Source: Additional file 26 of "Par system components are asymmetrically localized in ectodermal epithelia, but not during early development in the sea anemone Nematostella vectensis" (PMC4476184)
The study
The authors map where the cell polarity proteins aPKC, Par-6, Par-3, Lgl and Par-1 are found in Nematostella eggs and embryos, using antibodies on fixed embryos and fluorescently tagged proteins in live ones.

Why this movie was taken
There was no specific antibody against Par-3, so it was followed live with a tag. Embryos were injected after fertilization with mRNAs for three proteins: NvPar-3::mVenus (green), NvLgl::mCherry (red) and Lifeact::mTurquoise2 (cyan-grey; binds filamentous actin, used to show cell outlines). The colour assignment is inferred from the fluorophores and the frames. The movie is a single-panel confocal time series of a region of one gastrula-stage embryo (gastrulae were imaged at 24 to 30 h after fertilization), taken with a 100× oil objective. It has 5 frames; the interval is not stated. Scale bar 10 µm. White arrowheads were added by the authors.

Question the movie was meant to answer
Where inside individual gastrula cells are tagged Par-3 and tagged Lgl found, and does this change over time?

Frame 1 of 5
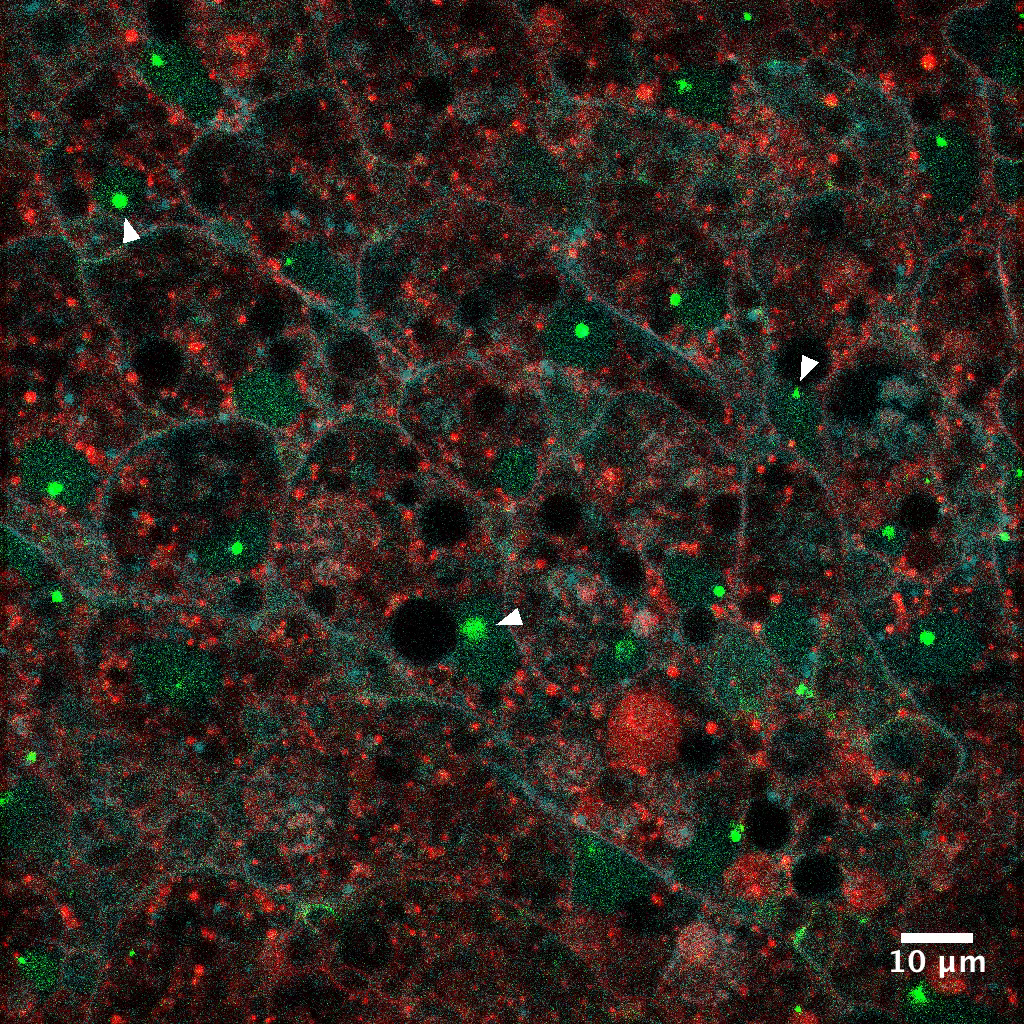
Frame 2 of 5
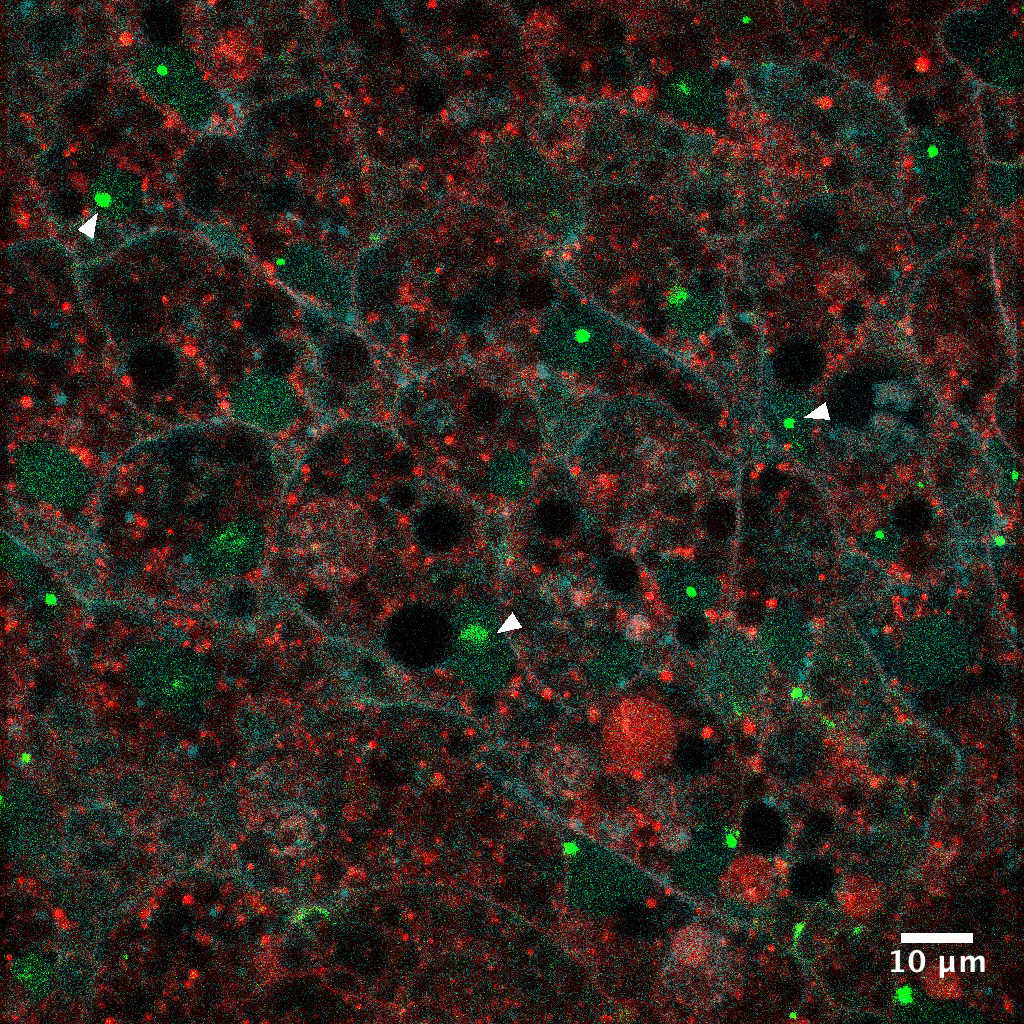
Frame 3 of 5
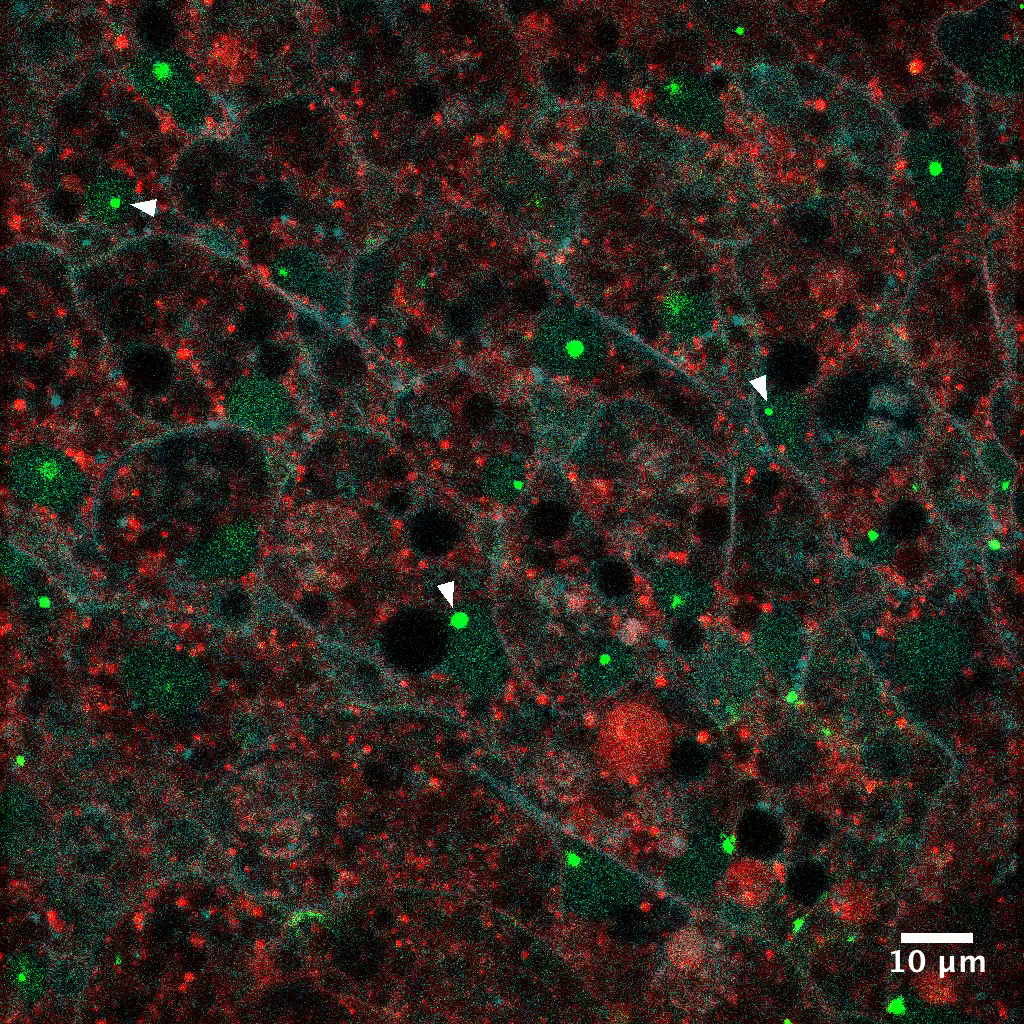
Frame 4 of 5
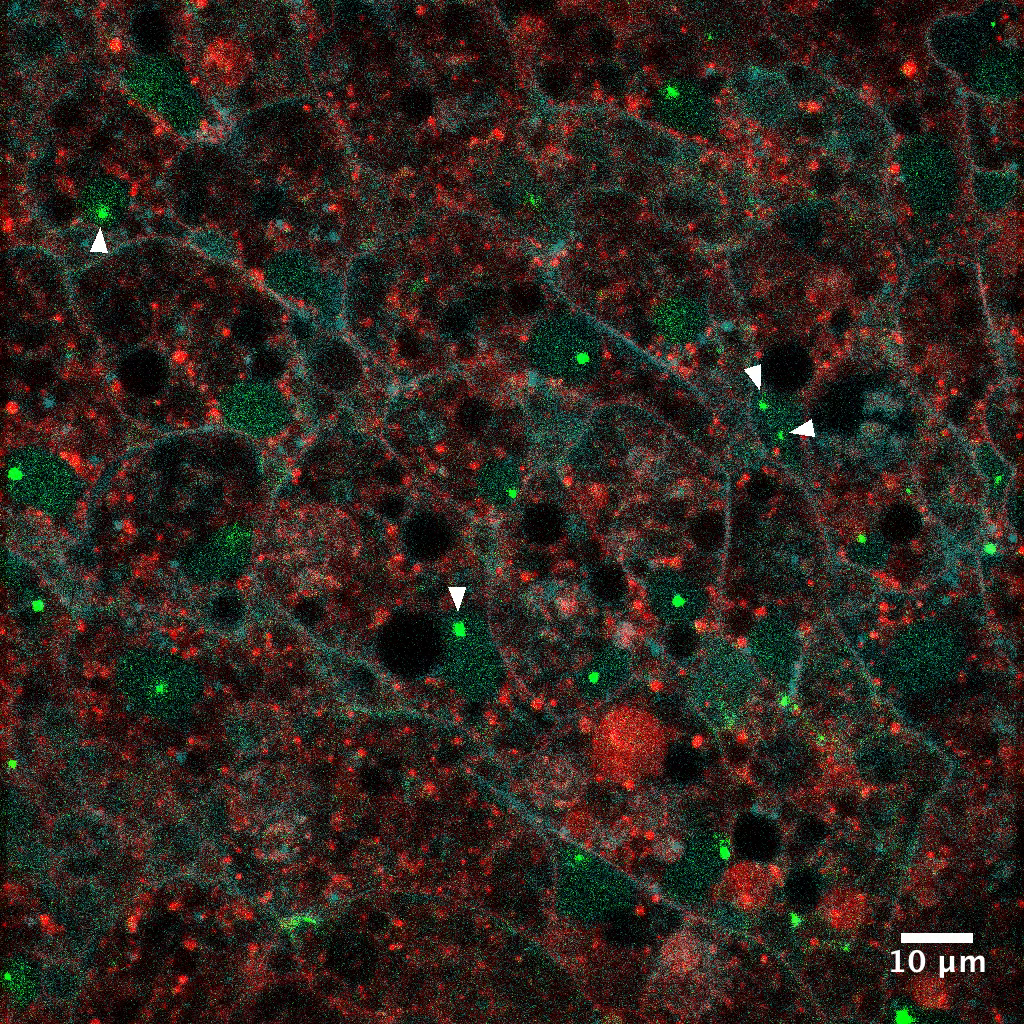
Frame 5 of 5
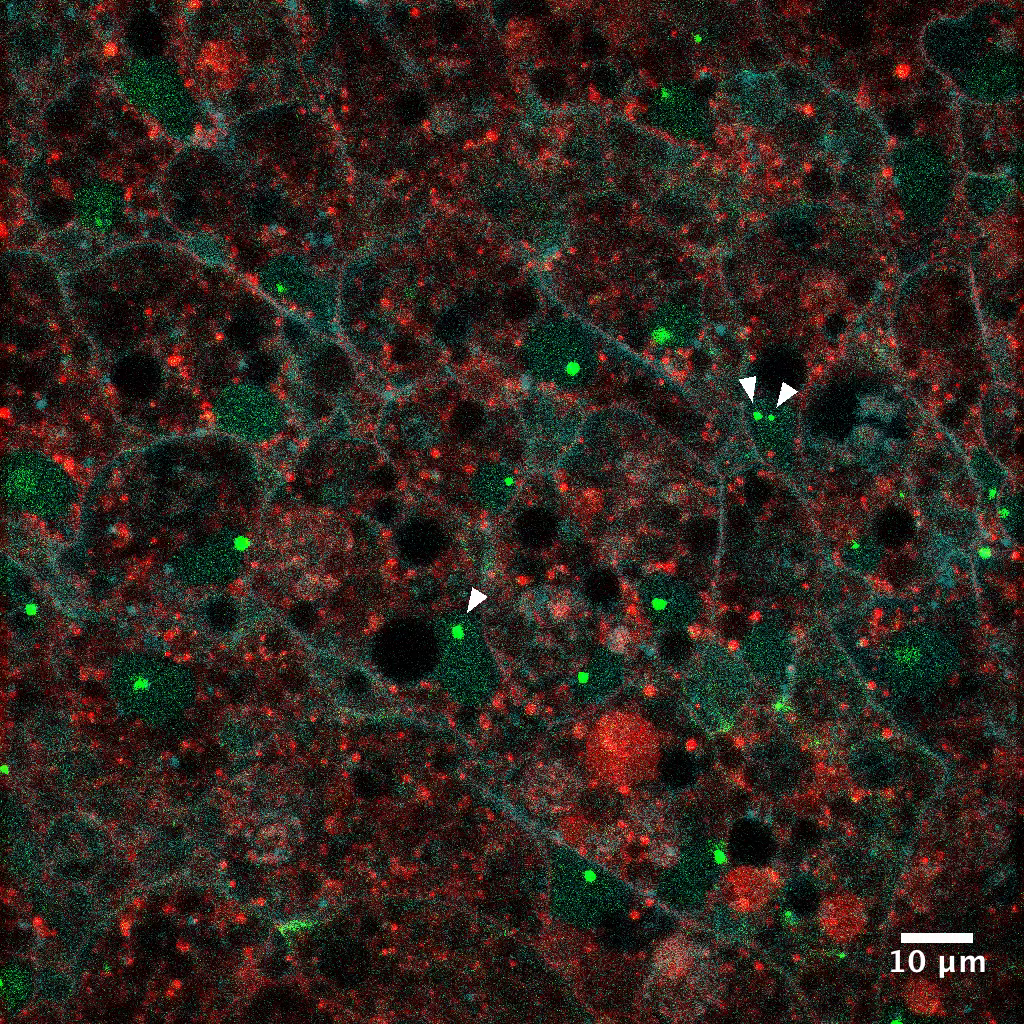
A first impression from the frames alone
Several cells appear to run an unsynchronised assembly cycle of Par-3 bodies: compact, loose, diffuse, then compact again. Seen: the left-of-centre compartment goes compact focus, loose cluster, diffuse, faint cluster, compact focus at its edge. The upper centre-right one goes compact, loose, loose, nearly diffuse, bright compact. The far-left one goes compact, diffuse, cluster, compact, broad patch. The small one above the Lgl body goes loose cluster, diffuse, then compact for three frames. Neighbours are in different phases. Inference: Par-3 may cycle repeatedly between a dispersed pool and a condensed body, each cell on its own clock, with the loose cluster as an intermediate. The notes raise reversibility for one compartment; the recurrence of a similar order in several cells goes further. Main alternative: a permanent sphere wandering through the thin optical section would give the same order, because it blurs before it vanishes.

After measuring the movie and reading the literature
Par-3 bodies drifting in depth can mimic cycles
Tagged Par-3 forms bright balls inside sea anemone embryo cells, and their apparent compact-loose-vanished-compact cycle may be only a ball moving through a thin slice of focus, because the paper's depth scans show similar shapes at different depths of single balls, although the decisive test cannot be run on these data.

The decisive test, timed z-stacks of these same bodies, does not exist, and one control went against my first explanation. Both limit what follows.

What is seen: in 4 of 4 named compartments a bright ball of tagged Par-3, about 2 µm across, changes between compact, loose, nearly absent and compact again, out of step with neighbours. Bleaching is 3%, the tissue drifts smoothly and most large vacuoles keep their size. Five frames at an unknown interval show no period.

The inference, repeated assembly and dispersal, lacks support because depth offers a simpler route. In the paper's depth scans, a ball seen compact at one level is often a loose, grainy patch a few slices deeper. Among round isolated balls this was deep-side only in 76 of 156 at gastrula (7 shallow only, 68 with no loose phase) and in 263 of 674 at blastula (39 and 329). The bias holds in every third of the slices, which argues against a cell-by-cell clock. Six loose states from the movie were each matched in peak and width at some depth by 16-55 of 156 and 35-144 of 674 balls. So depth can produce these states in some balls, not in all. Balls also step a median 1.5 µm sideways per frame (n=35); equal steps in depth are inferred, not seen.

I first blamed one-sided blur. Lgl and cyan spots in the gastrula stack do not support that: 18 against 10 and 19 against 13, and no bias in the brighter matched class. The loose deep face may therefore be real structure of the Par-3 body. Its cause is untested.

If balls dissolved into their compartment, its haze should rise by at least about 2.5 units. The mean rise was 0.9 (-0.2 to 2.0), yet 3 of 8 compartments reached their expected rise. Correlation was rho=-0.29, p=0.011 with a leaky mask and r=-0.18, p=0.20 with a stricter one. This is undecided, and saturation blocks a mass balance.

The authors report the balls as astral and centrosomal Par-3 (figures 9, 12, 13); no cycle was found in the passages read. Reversible cell-cycle Par clustering is known in fly neuroblasts, and an overexpressed Par-3 fragment forms spherical aggregates in fly oocytes. Verdict: a real appearance, most likely lasting mobile bodies crossing the focal plane (about 65%); true dissolution is not excluded.

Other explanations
(a) True reversible dissolution and re-formation, each cell on its own clock: about 0.2. For: order, desynchrony, grainy patches; haze higher when no body is in view in 5 of 8 compartments, at or above the expected rise in 3 (far left, 925/640, 940/140). Against: mean rise 0.89 (bootstrap interval -0.19 to 2.02) versus at least about 2.5 expected for full dissolution into the compartment; out-of-focus body light would also raise haze. Within-cell haze against body signal: rho=-0.29, p=0.011 (body light could leak into the mask); stricter mask r=-0.18, permutation p=0.20. Undecided.
(b) Centrosome/aster changes, the authors' identification: about 0.12. For: two foci in one compartment in frames 4-5; a compact core with a loose side is compatible with the z-stacks. Against: no centrosome or microtubule marker in this movie, no division seen.
(c) Bleaching, whole-field focus jump, repeated frames: about 0.03.
What the body is (centrosomal material or overexpression condensate) is not settled.

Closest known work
Nearest: PMC7211019 (passages opened). Same: Par-3-family clusters form and disassemble, with the cell cycle, by condensation. Differs: endogenous cortical puncta in Drosophila neuroblasts, staged by cell cycle. Nothing is left as new here beyond untested single-cell dissolution of these balls in Nematostella.
PMC5583741 (passages opened): review; an overexpressed Par-3 fragment makes large spherical aggregates in the Drosophila oocyte, and Par-3 clusters associate with centrosomes. No cycling of such balls.
PMC6067901 (passages opened): same tagged NvPar-3; punctate localization noted; no cycle in the passages read.
PMC11225583 (passages opened): doubts nuclear-envelope Bazooka staining.
PMC11383301, PMC6584329, PMC5563072: search results only, C. elegans PAR-3 assemblies.

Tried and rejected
One-sided optical blur as the full cause: not supported by the Lgl and cyan control, withdrawn. First z-stack counts included cell junctions; replaced by a check. First haze test replaced by checks, neither decisive. Texture against noise inconclusive; the z-stack part used unfiltered detections. Integrated intensity over time: blocked by saturation. A check was a syntax error and gave nothing.

